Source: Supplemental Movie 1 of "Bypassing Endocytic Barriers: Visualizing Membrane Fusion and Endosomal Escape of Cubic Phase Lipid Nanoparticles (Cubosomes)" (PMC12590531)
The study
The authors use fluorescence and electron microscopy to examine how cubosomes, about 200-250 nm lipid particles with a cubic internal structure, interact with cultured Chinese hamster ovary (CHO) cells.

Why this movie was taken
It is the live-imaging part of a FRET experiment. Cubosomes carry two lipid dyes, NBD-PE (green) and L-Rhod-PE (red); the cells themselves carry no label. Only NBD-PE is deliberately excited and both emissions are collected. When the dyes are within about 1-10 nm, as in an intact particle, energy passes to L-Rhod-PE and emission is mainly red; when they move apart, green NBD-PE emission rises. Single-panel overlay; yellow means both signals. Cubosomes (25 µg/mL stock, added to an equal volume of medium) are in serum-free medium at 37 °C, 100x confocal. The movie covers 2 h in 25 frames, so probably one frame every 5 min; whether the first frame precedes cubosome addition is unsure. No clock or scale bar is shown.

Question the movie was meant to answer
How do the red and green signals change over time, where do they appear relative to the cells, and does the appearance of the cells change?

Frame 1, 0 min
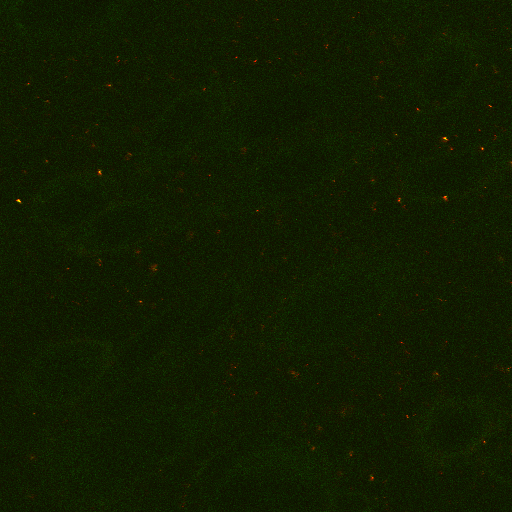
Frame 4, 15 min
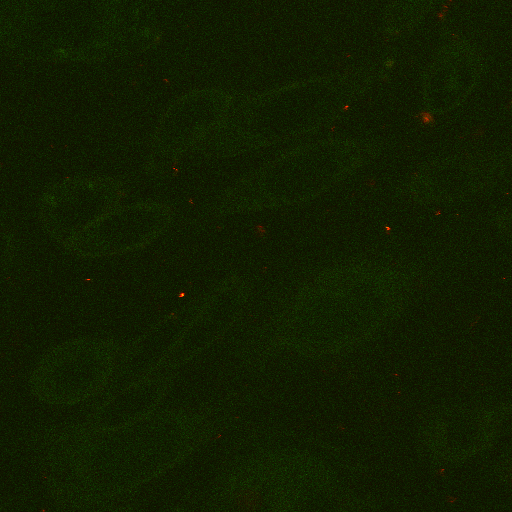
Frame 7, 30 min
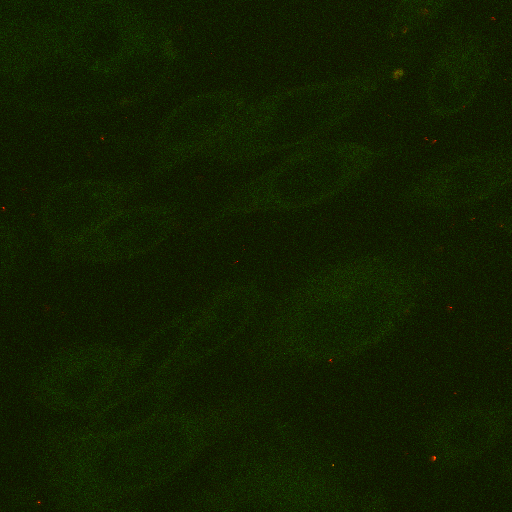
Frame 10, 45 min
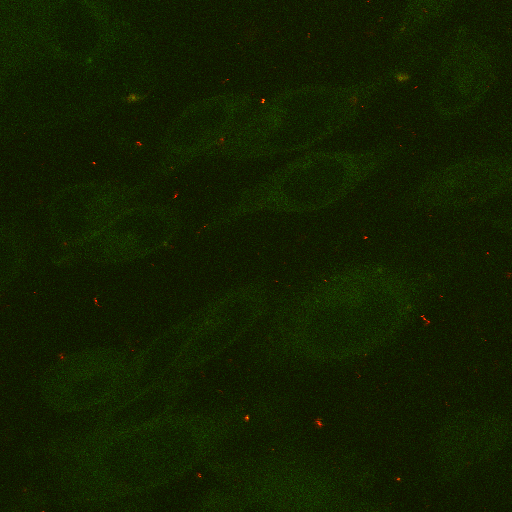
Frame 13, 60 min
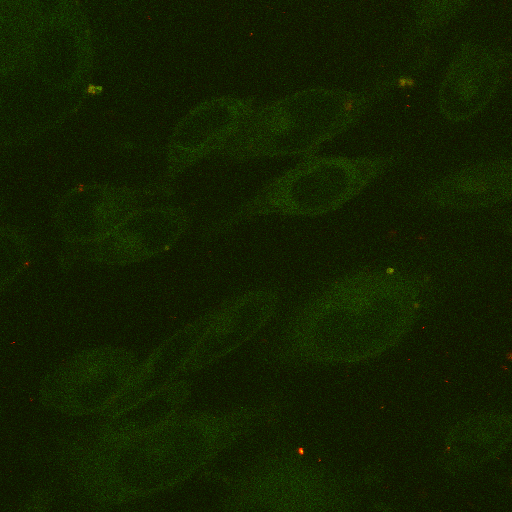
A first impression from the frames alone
Two-step lipid gain: slow NBD-PE-range loading, then an abrupt switch to dense dual-dye filling. Seen: for about 75 min cells gain weak NBD-PE-range signal around nuclei and in patches with normal form; in five cells this switches within one to three frames to strong staining in both dyes. Inference: a slow route (monomer exchange, hemifusion or vesicle traffic) precedes a distinct fast route. The slow signal may be NBD-PE leaving particles without a matching amount of L-Rhod-PE, so the donor-acceptor readout would not report fusion alone.

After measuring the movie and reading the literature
Five cells switch from green-only to two-colour filling
Cells bathed in two-dye lipid particles brighten slowly for over an hour with one fixed, mostly green colour; then 5 of 15 measured cells, around the time most of them visibly change shape, turn abruptly yellow because red rises well above what their green signal would give.

What is untested comes first: this movie has no direct acceptor excitation, permeability dye or untreated time-lapse, so routes and causes are inference. What is seen is clear.

The first reader described weak green loading followed by abrupt two-colour filling in five cells. In eleven cells with fitted lines, red rises with green on nearly the same line during the slow phase: slope 0.39-0.46, r at least 0.987. Five of five failing cells leave it at frames 18-23; none of ten measured non-failing cells does. At equal green, red is 1.5-1.8 times the unswitched value in the first switched frame (four cells with a match) and 2.2-3.1 times at the end (three cells). Intact comparison points at high green are few. Departure is abrupt, but filling continues to the last frame.

Early free particles have red/green near 5-8, whereas the slow slope of 0.43 is no higher than my rough reading of the detergent-dispersed spectrum. The simplest inference is spectral bleed-through with little energy transfer. That cannot distinguish dilute acceptor from missing acceptor, so NBD-PE leaving alone remains untested. Slow spontaneous transfer of N-NBD-DOPE between liposomes and the supplement's report of directly excited L-Rhod-PE in cells at 2 h make it less likely; I could not view that image.

The second state accompanies cell failure. Shape changed one frame before the switch in two cells, in the same frame in two, and equivocally in one. Edge-first filling is supported in only one cell. I favour surface failure admitting more of both lipids, with energy transfer recovering as they concentrate.

One check went against me. Mean green suggested that load does not separate failing from intact cells, but those discs included dark nuclei. Judged by the brightest tenth of each cell, three of five failing cells exceeded every intact cell before switching, two of them after contracting; the other two did not. Overload as the trigger, close to the paper's view, is therefore not excluded.

The source paper plots the slow rise to 60 min in this same field and says that by 2 h both signals rise until saturation and death. It does not plot the switch or separate cells. The nearest general precedent I opened is leaky membranes raising nanoparticle uptake. What remains new is the fixed-slope state and its break in single cells exposed to cubosomes: a new case of a known kind, in one field. Alternating 488 and 561 nm excitation, single-dye particles and a permeability dye at faster intervals would decide it.

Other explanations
1. One continuous uptake process: lipid overload triggers failure and density restores FRET, close to the paper's saturation account (30%). For: 3 of 5 failing cells had higher local green before switching than any of 10 intact cells, and R/G keeps rising with load after the switch. Against a single smooth curve: slope is constant up to C1's bright pre-switch frame, intact-phase pixels at green 45-70 still have red 18 against 58 in switched regions (814 intact pixels only), and matched cell means differ 2.2-3.1x in 3 of 3 cells. Overload as trigger plus leak as second route is a live combination.
2. Slow phase is NBD-PE alone by monomer exchange (10%). For: slow red fits bleed-through. Against: N-NBD-DOPE transfers spontaneously at only about 0.01-0.1%/min between liposomes (different system), and Fig. S5 text reports L-Rhod-PE in cells at 2 h with added 561 nm light, which may include failed cells. A mobile NBD metabolite is an untested variant.
3. Autofluorescence (under 5%). For: no untreated time-lapse. Against: steady rise from near zero, early rims, dark untreated image at 0 min.
4. Fusion or endocytic traffic feeding the slow phase: compatible with the best explanation; not separable.
5. Rounding into focus, background or saturation: rejected for the ratio change; C2 rounding at frame 18 left its residual unchanged (z -1.7).

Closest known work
Nearest: PMC12590531 (opened; source). Same movie; reports the slow green rise and both signals rising to saturation and death. New here: fixed slow-phase slope, break in 5 of 5 failing and 0 of 10 other cells.
PMC4199777 (opened; only one passage): leaky membranes raise nanoparticle uptake; same principle, different particles and cause.
PMC6776645 (opened, passages): cubosome fusion with bilayers and cells by TIRF, with lipid exchange after bilayer saturation; no two-dye record of failing cells.
PMC5460167 (opened, passages): minimal spontaneous N-NBD-DOPE transfer; bears on the slow route.
PMC8176590 (opened, passages): monoolein particles enter largely energy-independently and sit near the nucleus; resembles the slow pattern, no switch.
PMC6364503 (opened, passages; review): links fusogenic lipids to membrane damage.
PMC3083409 (opened, passages): membrane-inserting drug causes permeabilisation and giant vesicles; similar morphology, no lipid particles.

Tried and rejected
My own first claim that slow load does not separate failing cells was weakened: it used discs including nuclei, and by local 90th percentile 3 of 5 failing cells exceed all intact cells. Shape change always before the switch: not supported, 2 of 5 earlier. Edge-first entry as a rule: 1 of 5. Single R-versus-G curve: against matched-green data, with sparse high-green intact points. Gain drift and splicing: background and frame correlations smooth. Automatic outlines for C1, C3, C4, C5 merged with neighbours or fragmented; areas unused. Late puncta counts contaminated by cell texture; unused. Ten searches used.

